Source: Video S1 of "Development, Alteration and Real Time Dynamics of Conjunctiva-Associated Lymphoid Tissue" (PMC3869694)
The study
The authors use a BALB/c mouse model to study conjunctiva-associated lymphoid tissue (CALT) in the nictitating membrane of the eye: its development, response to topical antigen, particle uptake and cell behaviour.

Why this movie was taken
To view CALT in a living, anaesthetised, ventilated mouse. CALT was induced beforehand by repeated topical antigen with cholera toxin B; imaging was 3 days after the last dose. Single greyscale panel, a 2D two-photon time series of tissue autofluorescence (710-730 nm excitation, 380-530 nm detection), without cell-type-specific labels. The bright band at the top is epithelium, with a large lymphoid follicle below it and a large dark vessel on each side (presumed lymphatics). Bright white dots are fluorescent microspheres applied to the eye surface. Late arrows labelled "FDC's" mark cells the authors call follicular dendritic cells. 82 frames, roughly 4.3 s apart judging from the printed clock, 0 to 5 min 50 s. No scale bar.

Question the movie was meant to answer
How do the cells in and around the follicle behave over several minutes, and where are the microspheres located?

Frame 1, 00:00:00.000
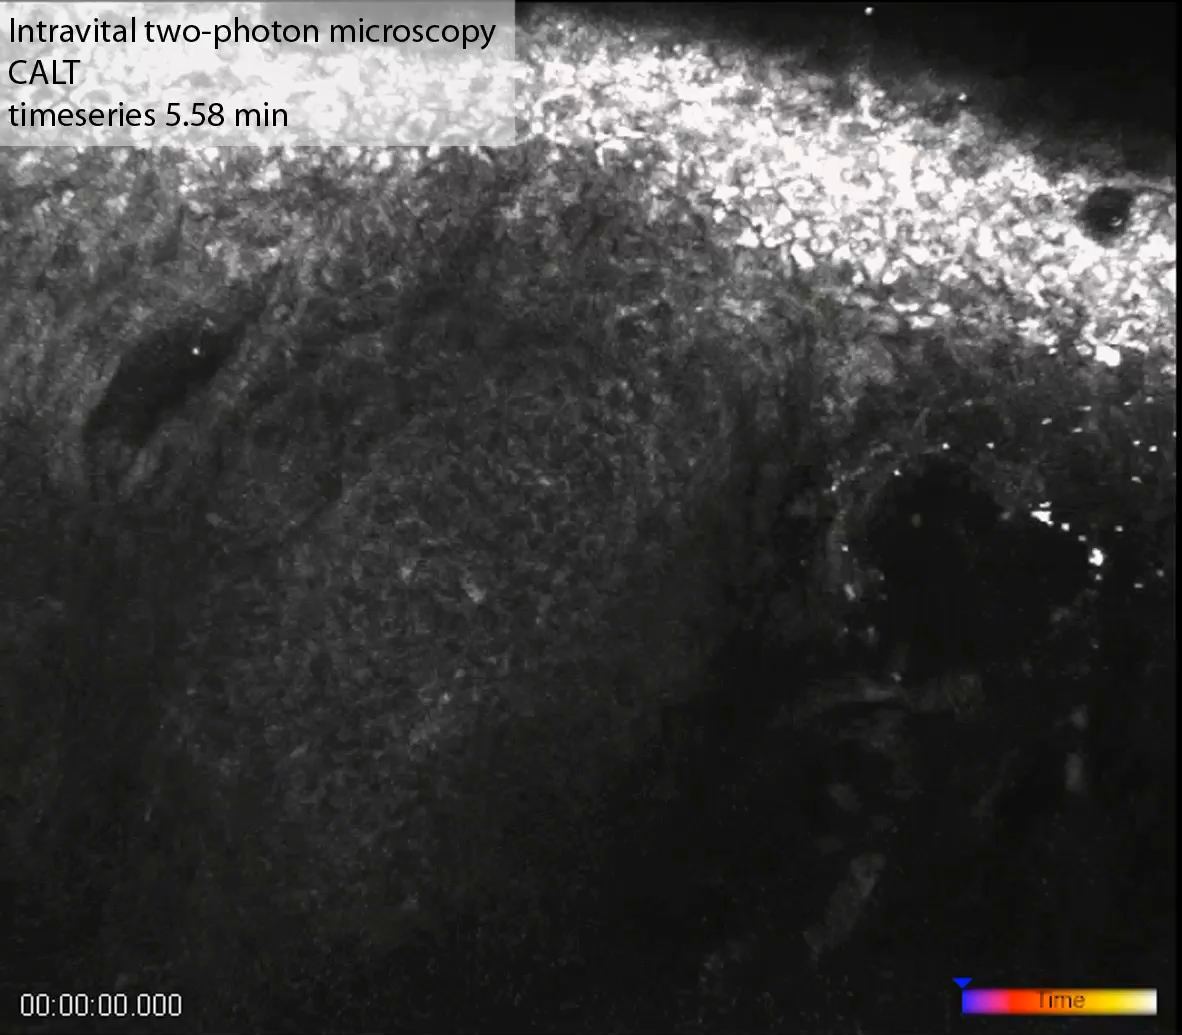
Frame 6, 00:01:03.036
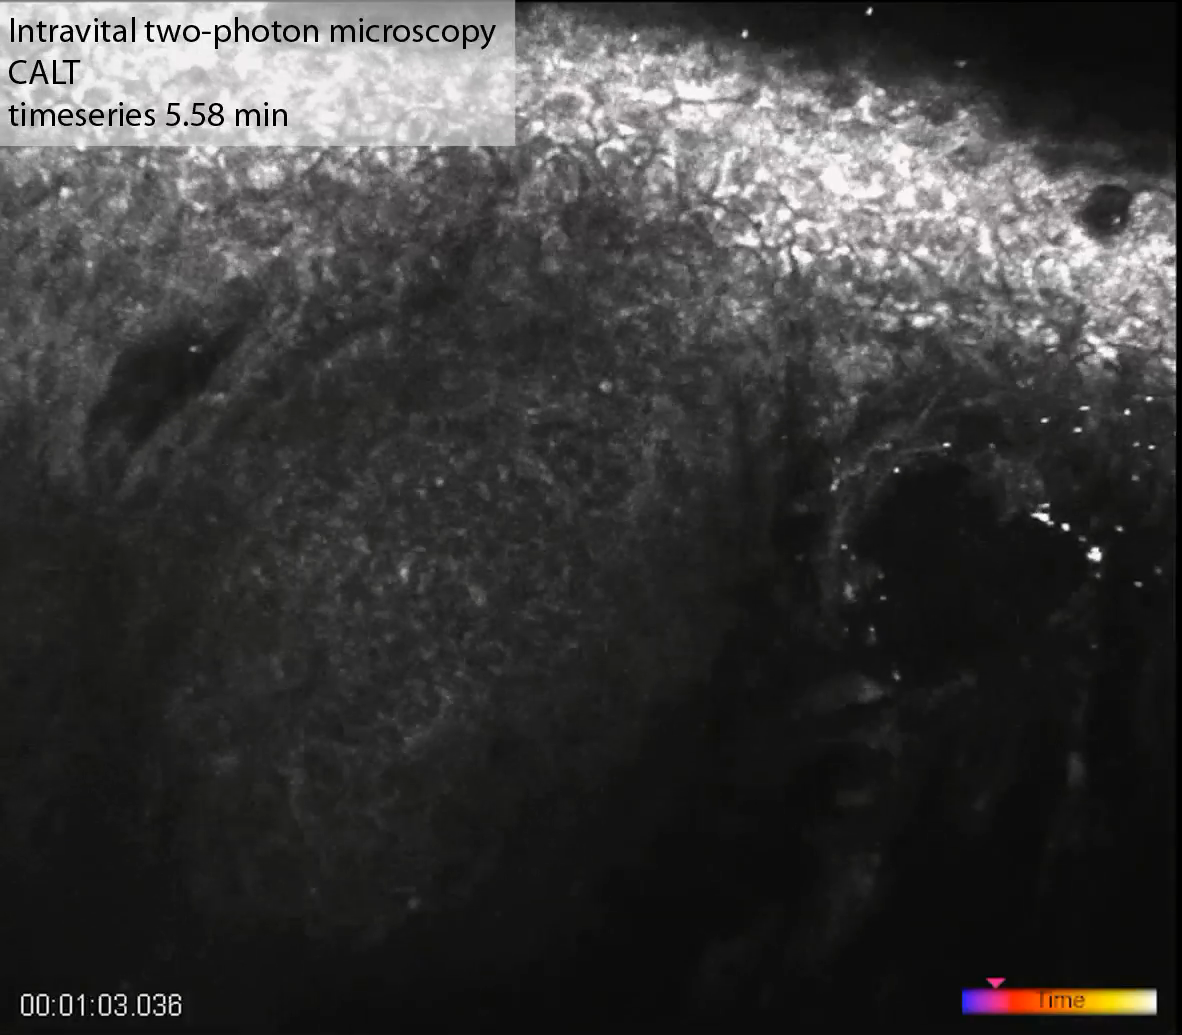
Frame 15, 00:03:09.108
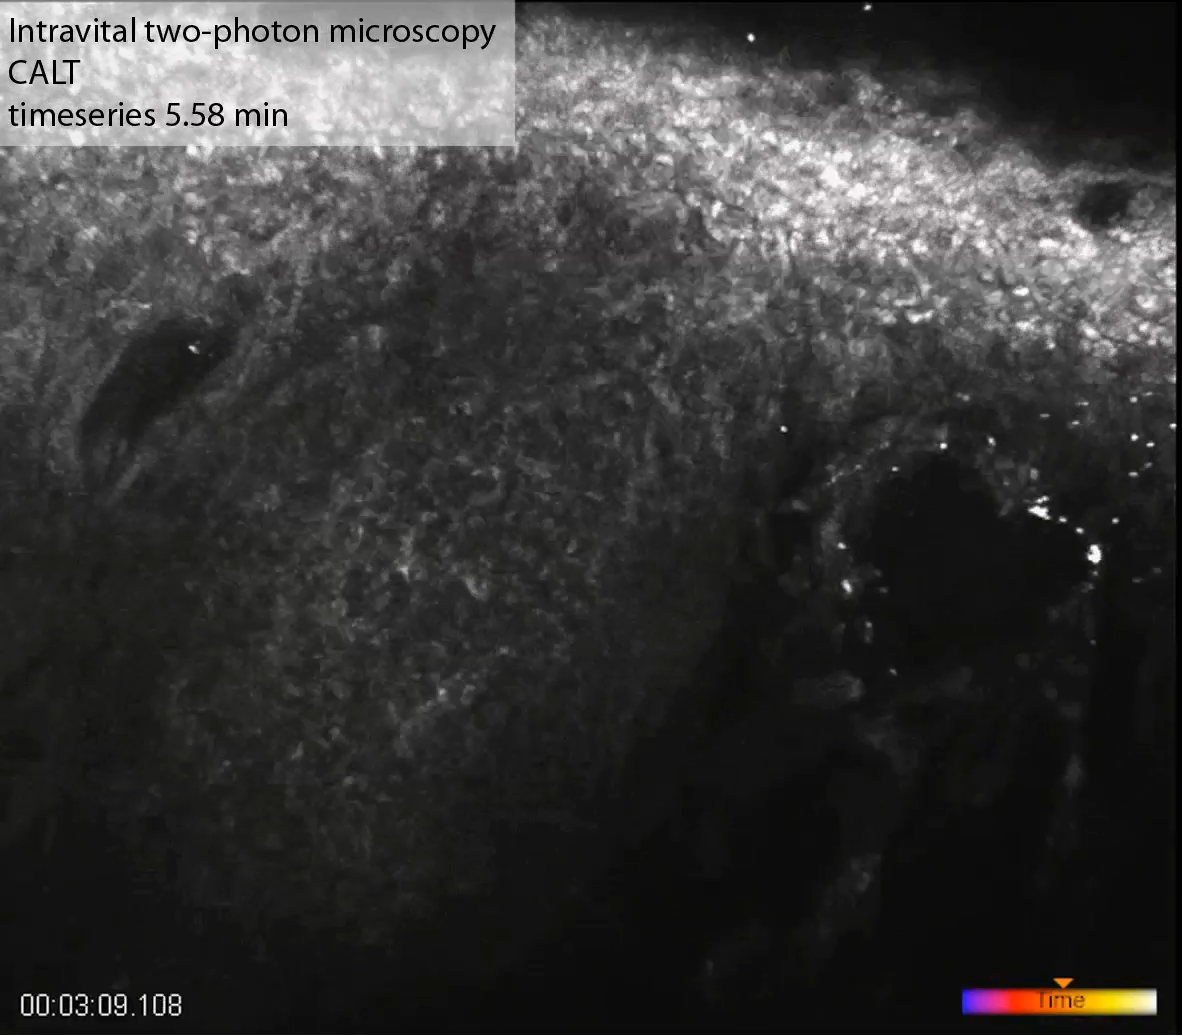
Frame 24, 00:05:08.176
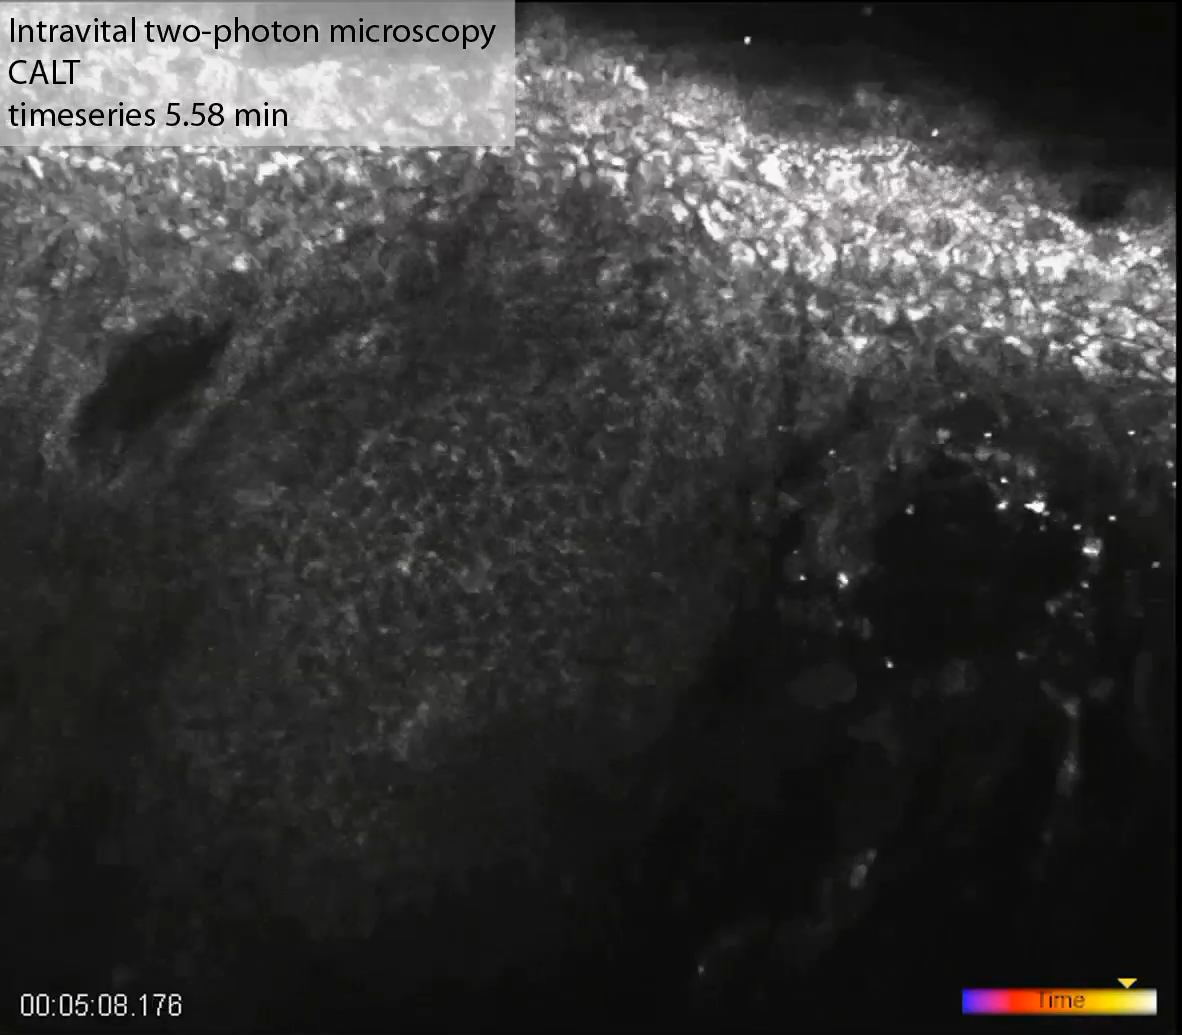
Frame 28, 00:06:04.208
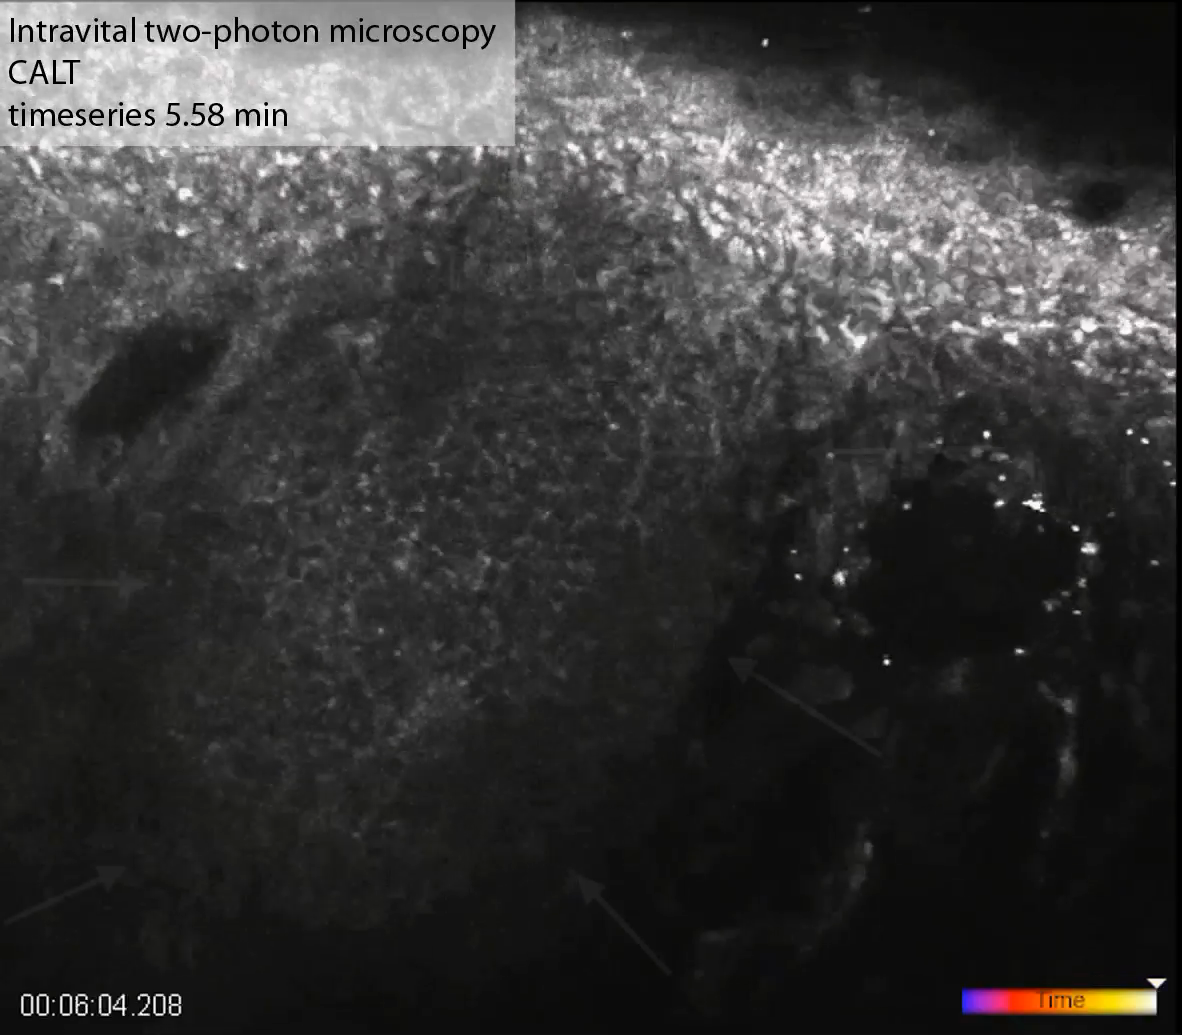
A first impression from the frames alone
The fine follicular grain turns over within tens of seconds while the marked cells stay fixed. Seen: the texture between the two central cells and the low strand loses its pattern faster than the epithelium or vessel edges, and the marked sites recur throughout. Known: follicular lymphocytes crawl on stationary stroma. Inference: label-free autofluorescence may report bulk lymphocyte motility as a decorrelation rate, even where single cells cannot be tracked. The effective sampling is coarse (about 14 s per file frame in each pass), and breathing-related line shifts probably contribute.

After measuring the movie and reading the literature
Follicle cells keep moving; dendritic-shaped cells stay put
In one unlabelled lymphoid follicle in a live mouse eye, the packed texture rearranges within about a minute while nearby tissue and two dendritic-shaped cells hold their places, which is essentially what the authors already reported.

What cannot be tested comes first: no dead, fixed or motility-blocked tissue, no labelled cells, no second follicle and no raw data are available. What follows is one follicle in one compressed recording, shown three times over and sampled mostly every 14 s.

The observation holds. Among patches bright enough to judge, 13 of 14 in the follicle lost more than 30% of their 14 s correlation by 56 s, against 6 of 13 at its rim and 0 of 20 outside; 0 of 9 outside patches matched for brightness and contrast did so. The correlation peak in the follicle widens with lag and that in epithelium hardly does, which points to displacement rather than flicker. The two central marked cells held their pattern in 13 of 13 frame pairs, the low strand in 9 of 13.

Several results cut the other way. Very dim background also loses its pattern: 23 of 131 outside patches did, all dim, so the dark lower follicle is not interpretable. The marked cells are not unique, since 17 of 78 unmarked bright blobs persisted as well. The right-hand stroma loses correlation at longer lags. Stable unmarked islands and a stable rim are at best suggestive.

The best explanation is crawling cells, probably lymphocytes, among stationary dendritic-shaped cells. Displacement is seen; the identity of both populations rests on the authors' morphology and histology, and active motility as the cause is untested here. The reader's further idea, that decorrelation reports bulk motility, is reasonable as a relative index above a brightness limit. It is not a calibrated rate, because jitter or marking error also moves the "non-motile" markers in S3.

Video S3 reproduces the difference but is the same recording. S2, a different scene, is only suggestive.

The source already states the biology: its Video S1 legend describes rapid migration in the follicle and three unmoving dendritiform cells, and Figure 7 and Video S3 give tracks and a follicular velocity of 8.0 um/min. A label-free study in cornea likewise reports motile cells beside non-migrating dendritic ones (PMC3197633). What remains is a small methodological point: hand-picked tracks give the speed of movers, whereas texture turnover reflects how much of the tissue moves. That use was not found in title-and-abstract searches for lymphoid follicles, and interest is low.

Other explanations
Main-cause probabilities.
1. Noise, dimness or compression: about 0.05. For: 23 dim outside patches decay too, so my earlier statement that noise cannot give a lag-dependent fall is withdrawn for dim areas. Against: 0 of 9 brightness- and contrast-matched outside patches decay; patches with added white noise kept 81-105% of the 14 s value at 56 s, though white noise does not imitate codec persistence.
2. Breathing, line shifts or local deformation: about 0.05. It adds loss everywhere (registered r exceeds unregistered), but the two central cells hold above 0.7 in 13 of 13 pairs after the same registration.
3. Slow focus drift: about 0.03. It should affect epithelium of similar grain; it may explain part of the right-stroma loss at 112 s.
4. Brightness flicker without movement: about 0.02. It predicts no widening of the correlation peak, which widens.

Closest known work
Nearest, opened: PMC3869694 (source). Same recording, same contrast of moving follicle cells and fixed dendritiform cells; differs only in using selected tracks rather than whole-texture turnover.
PMC3197633 (opened): label-free autofluorescence two-photon imaging of mouse cornea; immune cells average 9.5 um/min, dendrite-bearing cells do not migrate; no follicle, no decorrelation.
PMC9643435 (opened): antibody-labelled human lymphoid slices; lymphocytes about 2 um/min, follicular dendritic cell optical flow about 0.27 um/min.
PMC4273251 (opened by word search only): denoising of intravital two-photon mucosa data; no passage on follicles.
Abstract only: PMC6414452, PMC5165234 (motile germinal-centre B cells); PMC12642996 (dynamic OCT analysis).
Left as new: only the use of autofluorescence decorrelation in a lymphoid follicle, not found in title-and-abstract searches.

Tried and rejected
- 82 frames as a continuous series: rejected, it is replayed.
- Noise excluded as a cause everywhere: withdrawn, dim patches decay too.
- Fast-interior-to-stable-rim gradient: reduced. S1 supports it (follicle 0.55, rim 0.70; radial map) and the S3 grid agrees (0.57 vs 0.80), but my six hand-placed S3 patches overlap (rim 0.68-0.75, interior 0.44-0.93; tracking overlays may stiffen the interior), an earlier S3 rim set decayed like the interior, and rim patches may include tissue outside the follicle.
- Unmarked stable islands as a finding: not kept. Disjoint time halves agree only moderately at random interior sites (r=0.39). Of 6 candidate sites, 3 beat the random-site 95% level (0.53 and 0.56) in both halves, but they were chosen from the same data.
- Earlier half-by-half map agreement (0.56 without marked cells) shared frame 11; the disjoint value above replaces it.
- Calibrated speed: not attempted; no length found for the scale bar.
- One control script returned no output and one stopped part-way; their unfinished tests were rerun in checks.

